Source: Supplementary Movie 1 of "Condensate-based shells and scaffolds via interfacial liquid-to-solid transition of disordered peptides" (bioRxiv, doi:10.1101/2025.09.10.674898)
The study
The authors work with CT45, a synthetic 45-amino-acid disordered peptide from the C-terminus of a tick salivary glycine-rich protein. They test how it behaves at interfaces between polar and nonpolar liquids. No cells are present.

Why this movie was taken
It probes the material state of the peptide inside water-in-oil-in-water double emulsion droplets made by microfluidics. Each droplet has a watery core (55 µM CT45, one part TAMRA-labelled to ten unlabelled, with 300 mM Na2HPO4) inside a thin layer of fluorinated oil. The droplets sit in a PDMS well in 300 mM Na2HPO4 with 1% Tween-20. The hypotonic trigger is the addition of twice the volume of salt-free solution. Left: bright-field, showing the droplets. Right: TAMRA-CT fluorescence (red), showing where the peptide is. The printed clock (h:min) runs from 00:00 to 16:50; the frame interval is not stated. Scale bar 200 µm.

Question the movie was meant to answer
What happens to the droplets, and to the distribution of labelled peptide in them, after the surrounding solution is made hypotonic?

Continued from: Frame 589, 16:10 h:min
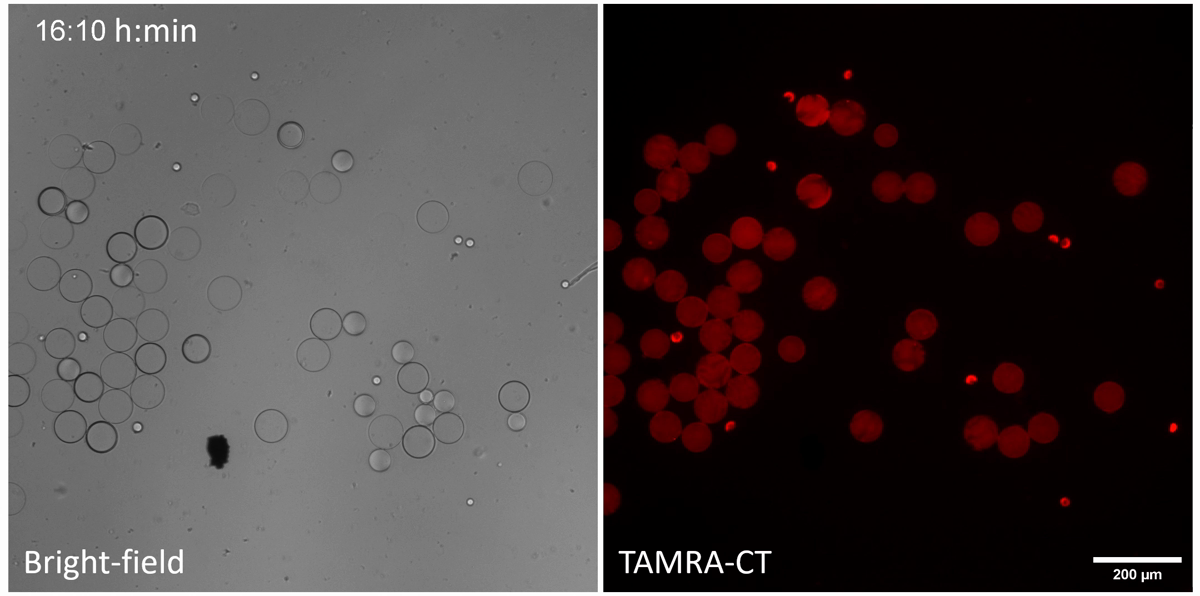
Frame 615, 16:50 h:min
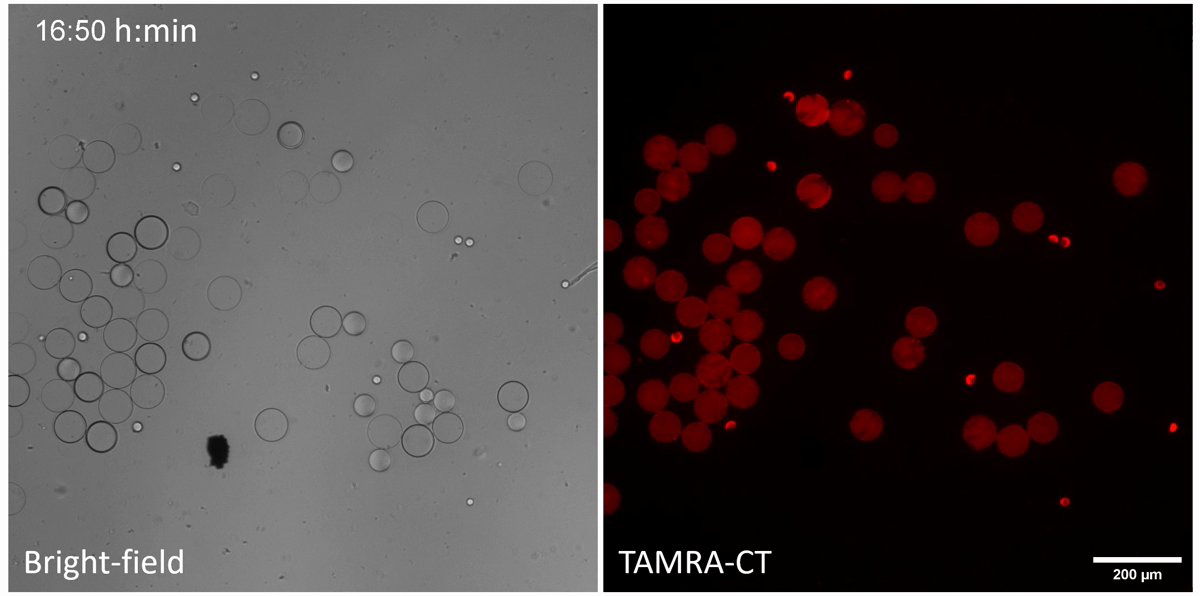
The system ends at rest: over these last 40 minutes no oil shell fails, the total stays at eleven, and the surviving cores neither swell nor dim measurably. Their size is consistent with a nearly spent osmotic drive, with the stretched oil still holding in most droplets.

All eleven CT45 remnants persist, the oldest for about 15 hours in dilute salt. On the remnant above the lower-right cluster, the open side of the TAMRA-CT crescent swings round without the crescent spreading over its bead, so the bead and its peptide probably turn together. The patchy survivors also keep their gaps.

Across the movie, hypotonic swelling stretched and sometimes burst the droplets, while labelled peptide tore into patches or collected as compact clumps on the retracted oil. This favours a cohesive, solid-like interfacial film. The movie does not measure stiffness or how much peptide escaped dissolved, and without undiluted droplets for comparison, ageing alone could explain some late ruptures.

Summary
Each droplet is a small osmometer: a CT45-containing, salty core wrapped in oil that lets water in slowly. The oil-water boundary gives the peptide a place to assemble. After the hypotonic trigger, surviving cores swelled mainly in the first hours, from about 55 to 70 µm by 03:20 and 74 µm by 09:40, about 2.4 times the volume at 00:10. TAMRA-CT dimmed as it spread, while total signal per intact droplet fell by less than 10%. Dark, sharp gaps were present in at least two droplets by 00:10 and spread to over half by 05:20, as if an interfacial film were tearing. Stretched oil then failed droplet by droplet: four ruptures by 03:20, eight by 05:20 and nine by 06:20. Swelling had largely stopped by 07:30, probably as the osmotic drive faded, yet isolated ruptures followed at 10:40-10:50 and 15:20-15:30. All eleven left compact TAMRA-CT clumps or crescents, nearly all on visible beads that are probably retracted oil. The oldest lasted about 15 hours. Most other droplets kept their cores to 16:50, and patchy survivors never healed.

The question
Hypotonic dilution swells the droplets and bursts a minority, about a fifth. Labelled peptide goes from nearly even discs to striped or patchy shells in most survivors, and to bright, persistent remnants wherever one bursts. The movie answers this clearly for droplet fate and visible peptide redistribution: compare 00:10 with 01:30, 03:20 and 07:30, then 16:50 for persistence. It undercounts cracking: a focal stack of the same cluster at about 17 hours, from the same study, shows stripes near the caps of nearly every droplet, while their equators look smooth with a bright rim. That also places the film at the oil-water boundary. Material state is answered only partly. Sharp gaps that turn without closing, and crescents that do not spread, favour a cohesive, solid-like film over a fluid layer. Stiffness and the dissolved fraction are not measured, and without undiluted or peptide-free droplets, osmotic effects cannot be fully separated from ageing.

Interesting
1. Torn films do not reseal, although free peptide may remain in the core. Remnants show only about a fifth to a third of the intact droplet's signal, so much of the rest may have been dissolved, unless saturation and self-quenching hide it. I estimate that 55 µM in a 55 µm core is only about 2 mg/m², near a typical protein monolayer, so after swelling too little may be left to coat new surface. Confocal sectioning and FRAP in the gaps at several concentrations would test this.

2. Cracking may depend on how fast the film is stretched, or on its thickness. Dark-rimmed, probably thick-shelled droplets swelled more slowly at first and ended at least as stretched (about 1.35-fold in diameter against 1.31), yet looked less striped. The association is modest, and focus or droplet size could explain it. In another movie of the study, shells first shrunk in strong salt, then expanded, show a single crack each, so film thickness or density clearly could matter. Diluting at graded rates, with focal stacks, would separate these.

3. CT45 remnants outlast an expected threefold salt drop. A related full-length tick glycine-rich protein forms condensates in salt that age from liquid to gel (PMC11794139), so poorly reversible assembly is plausible, though oil adsorption could also hold the peptide. Persistence is certain, but many remnants dimmed by about a quarter to 40%, mostly in the first hours, while intact droplets kept their total signal. Slow release, crumpling with self-quenching, or turning could explain it. Washing remnants in salt-free buffer or 1,6-hexanediol while measuring fluorescence, with labelled control peptides, would test this.

